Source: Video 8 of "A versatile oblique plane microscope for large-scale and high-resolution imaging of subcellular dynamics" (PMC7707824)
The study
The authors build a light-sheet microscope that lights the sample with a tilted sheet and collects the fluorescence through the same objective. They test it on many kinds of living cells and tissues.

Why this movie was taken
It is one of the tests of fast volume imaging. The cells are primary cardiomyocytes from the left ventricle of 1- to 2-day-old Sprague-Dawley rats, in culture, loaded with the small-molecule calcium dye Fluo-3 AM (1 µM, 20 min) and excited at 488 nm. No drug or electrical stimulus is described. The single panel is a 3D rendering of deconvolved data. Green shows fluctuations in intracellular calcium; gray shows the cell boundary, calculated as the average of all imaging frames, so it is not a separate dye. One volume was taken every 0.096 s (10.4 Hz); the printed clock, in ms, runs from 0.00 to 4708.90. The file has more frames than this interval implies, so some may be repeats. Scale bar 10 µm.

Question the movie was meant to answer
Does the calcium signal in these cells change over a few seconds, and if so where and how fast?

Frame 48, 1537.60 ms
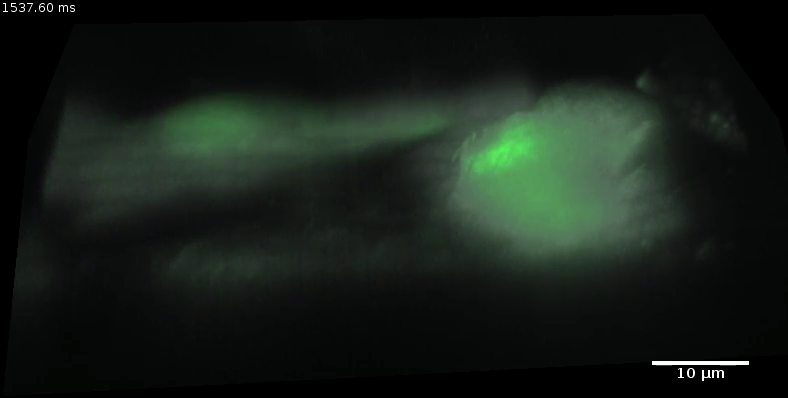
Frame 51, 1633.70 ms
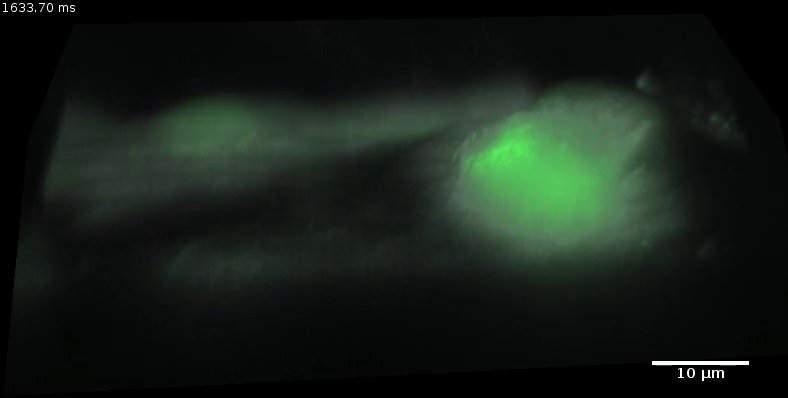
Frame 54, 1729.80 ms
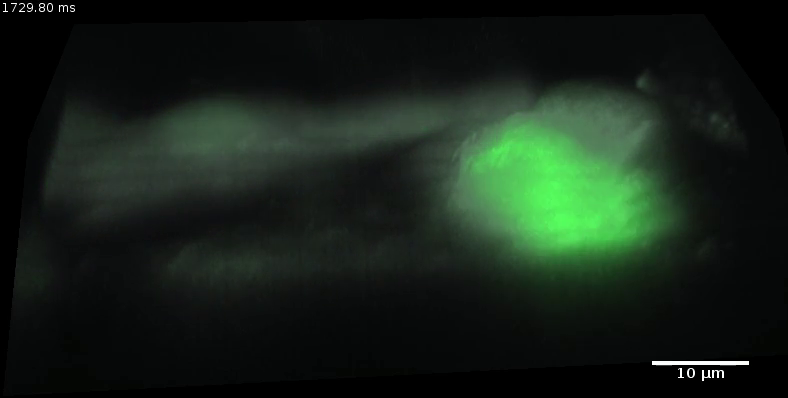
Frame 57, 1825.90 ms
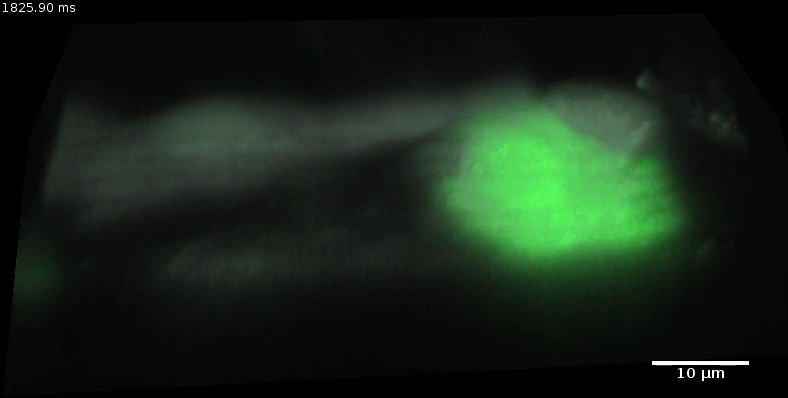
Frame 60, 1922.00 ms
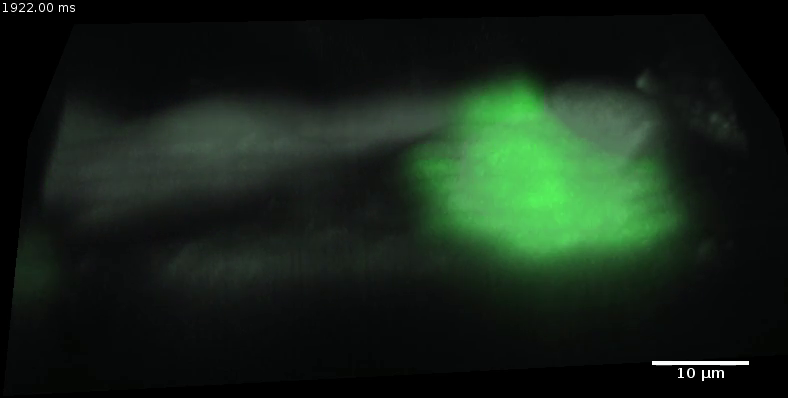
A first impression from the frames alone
The 'rounded cell' may be two overlapping cells: a quiet rounded cell and a spread myocyte that carries the wave. Seen: the wave's footprint does not match the rounded outline. It extends past that outline into the dim upper lobe, into finger-like streaks toward the elongated cell and weakly beyond the lower margin. It stops at a sharp border against the cap. The lobe and fringe have little resting signal compared with the rounded body, yet they brighten strongly. The patch hardly brightens, and by about 2400 ms the rounded outline with its patch looks as it did before. Inference: the notes separate only the cap, but a simpler account is a flat, weakly dye-loaded myocyte with its own nucleus and streaky ends, lying over or under a rounded, dye-rich cell that does not release calcium. The steady signal and patch would then belong to one cell and the wave to the other. This would change the amplitude ratios, the meaning of the 'unresponsive' patch, and which cell contacts the thin end.

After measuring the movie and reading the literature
A quiet cell may overlap the flashing one
In one film of cultured rat heart cells, a calcium wave that seems to cross a rounded cell spills past its outline and stops along a sharp line inside it, which fits two overlapping cells but is untested in depth, and the steady bright patch once counted as evidence is probably a display effect.

The test that would decide this, slicing the original volumes in depth, could not be run. What follows rests on one wave in one rounded body in one rendered movie.

The movie shows cultured newborn rat heart cells filled with a calcium dye. An elongated cell fires first; then a wave appears to cross a rounded cell. The first reader suspected that the rounded "cell" is two cells lying over each other.

Most of what was described is in the pixels. The film holds 50 separate volumes. About a third to a half of the brightening area lies outside the rounded body at the middle threshold, and about a fifth of the body stays silent. The upper lobe and streaky edges are dim at rest, yet rise eight- to tenfold, against two- to fourfold at two body sites. The wave moves from the middle into these edges without a break in timing. At the cap it stops along a line: green falls from 102 to 35 within about 2 micrometres. In 11 of 12 profiles this fall is clearly steeper than that of the resting signal, and lines drawn further inside show no such fall. A quiet cell spanning the line would explain this. But the resting signal is not flat there: it falls in 3 of 12 profiles and rises in 3.

One argument fails. The bright patch hardly changes, and this was read as a cell that does not release calcium. In volumes 19 to 22 the green layer behaves more like a maximum than a sum (rms 4.1-4.7 against 9.9-12.2), less clearly in volumes 18 and 23. The patch was already brighter than the wave, so it would look steady whether or not it responded. The gray outline is also clipped, so it is not a true membrane.

Other evidence is mixed or contrary. A compact region decays slowly, as nuclei of adult heart cells do (PMC6373492), but the patch cuts off its edge. Along the lower and left outline the wave and resting signal fade together with equal relative rise (5.5 inside, 5.7 outside), and only 26 of 44 directions show the step that overlap predicts. Bleaching does not separate the regions.

I put overlap at about 60%, two abutting cells at 22%, one uneven cell at 14% and a rendering effect at 4%. These are judgements. The paper does not discuss the point, though Figure 6A at 1.45 s shows the spill-over and the silent cap. Rounded heart cells lying on others are ordinary in culture (PMC9970973). The value is mainly a caution about reading amplitudes and silent spots from this rendering.

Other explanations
(a) Two abutting cells, cap and wave cell, side by side: about 22%. For: the wave edge seems to join the upper cleft to the right notch (by eye); the wave follows much of the remaining outline; resting green falls across the border in 3 of 12 profiles. Against: no consistent resting step (reversed in 3 of 12; median 1.2), no dark seam seen, and the lobe and fringes are much dimmer at rest than the body.
(b) One cell with uneven dye, a thick body, thin edges and a dye-bright patch: about 14%. For: smooth timing; equal dF/F0 along lower and left outline; 26 of 44 radial result; the patch needs no second cell. Against: the wave would stop abruptly where resting green mostly continues.
(c) Rendering, deconvolution or histogram matching makes the mismatch: about 4%. For: histogram matching and Imaris are listed, with plane spacing 3000 nm for Fig. 6A but 500 nm for the movie; gray is clipped. Against: the cap does not dim during the wave; the lobe rises from 10 to 104 in place.
(d) For the patch only: saturation instead of a maximum display. A 7-parameter saturating fit is better in volume 18 (4.8 against 5.4) and worse in 19-22 (4.9-6.7 against 4.1-4.7). Its ceiling (115-143) lies below the core peak of 161, so a global display ceiling is unlikely; local dye saturation is not excluded. Either way the patch does not show a silent cell.

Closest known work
Nearest: PMC9970973 (passages read), light-sheet calcium imaging of adult cardiomyocytes lying on a stem-cell-derived layer. Same: cardiomyocytes that round up in culture while lying over other beating cells. Differs: a designed two-cell-type co-culture with resliced sections. Left as new: only that this particular body in Video 8 may be such an overlap.
PMC4874460 (passages read): oblique-plane imaging of spontaneous calcium waves in isolated rat cardiac myocytes with Fluo-4 and a membrane dye. Same: fast volumes of waves. Differs: it has the membrane label and z-planes that this movie lacks; single isolated cells.
PMC6373492 (passages read): nuclear calcium is delayed and decays more slowly than cytoplasmic calcium in rat ventricular myocytes. Same: a slow-decaying region. Differs: paced adult cells, line scans.
PMC7771078 (passages read): laser-killed cardiomyocytes beside live ones. Same: a non-responding next to responding cells. Differs: induced death.
PMC12967522 (not opened; search abstract): maximum projection creates artificial overlaps. Same principle; yeast membranes.

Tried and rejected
Bleaching rate as a cell marker: does not separate body (0.64-0.67), cap (0.68) and fringes (0.62); the elongated-cell value is contaminated by its own wave. Streak spacing as a test for a stack-step artefact: weak, inconsistent autocorrelation, so such an artefact is not excluded for the streaks. Radial step across the outline: rest in/out 1.95, peak 1.77, 26 of 44 in the expected sense, no useful separation. Patch as evidence for a separate silent cell: rejected. Duration map: one compact slow region, but cut off by the patch mask. Video 13 as a control: wrong sample. Depth volumes on Zenodo could not be reached, so the decisive reslice was not done.

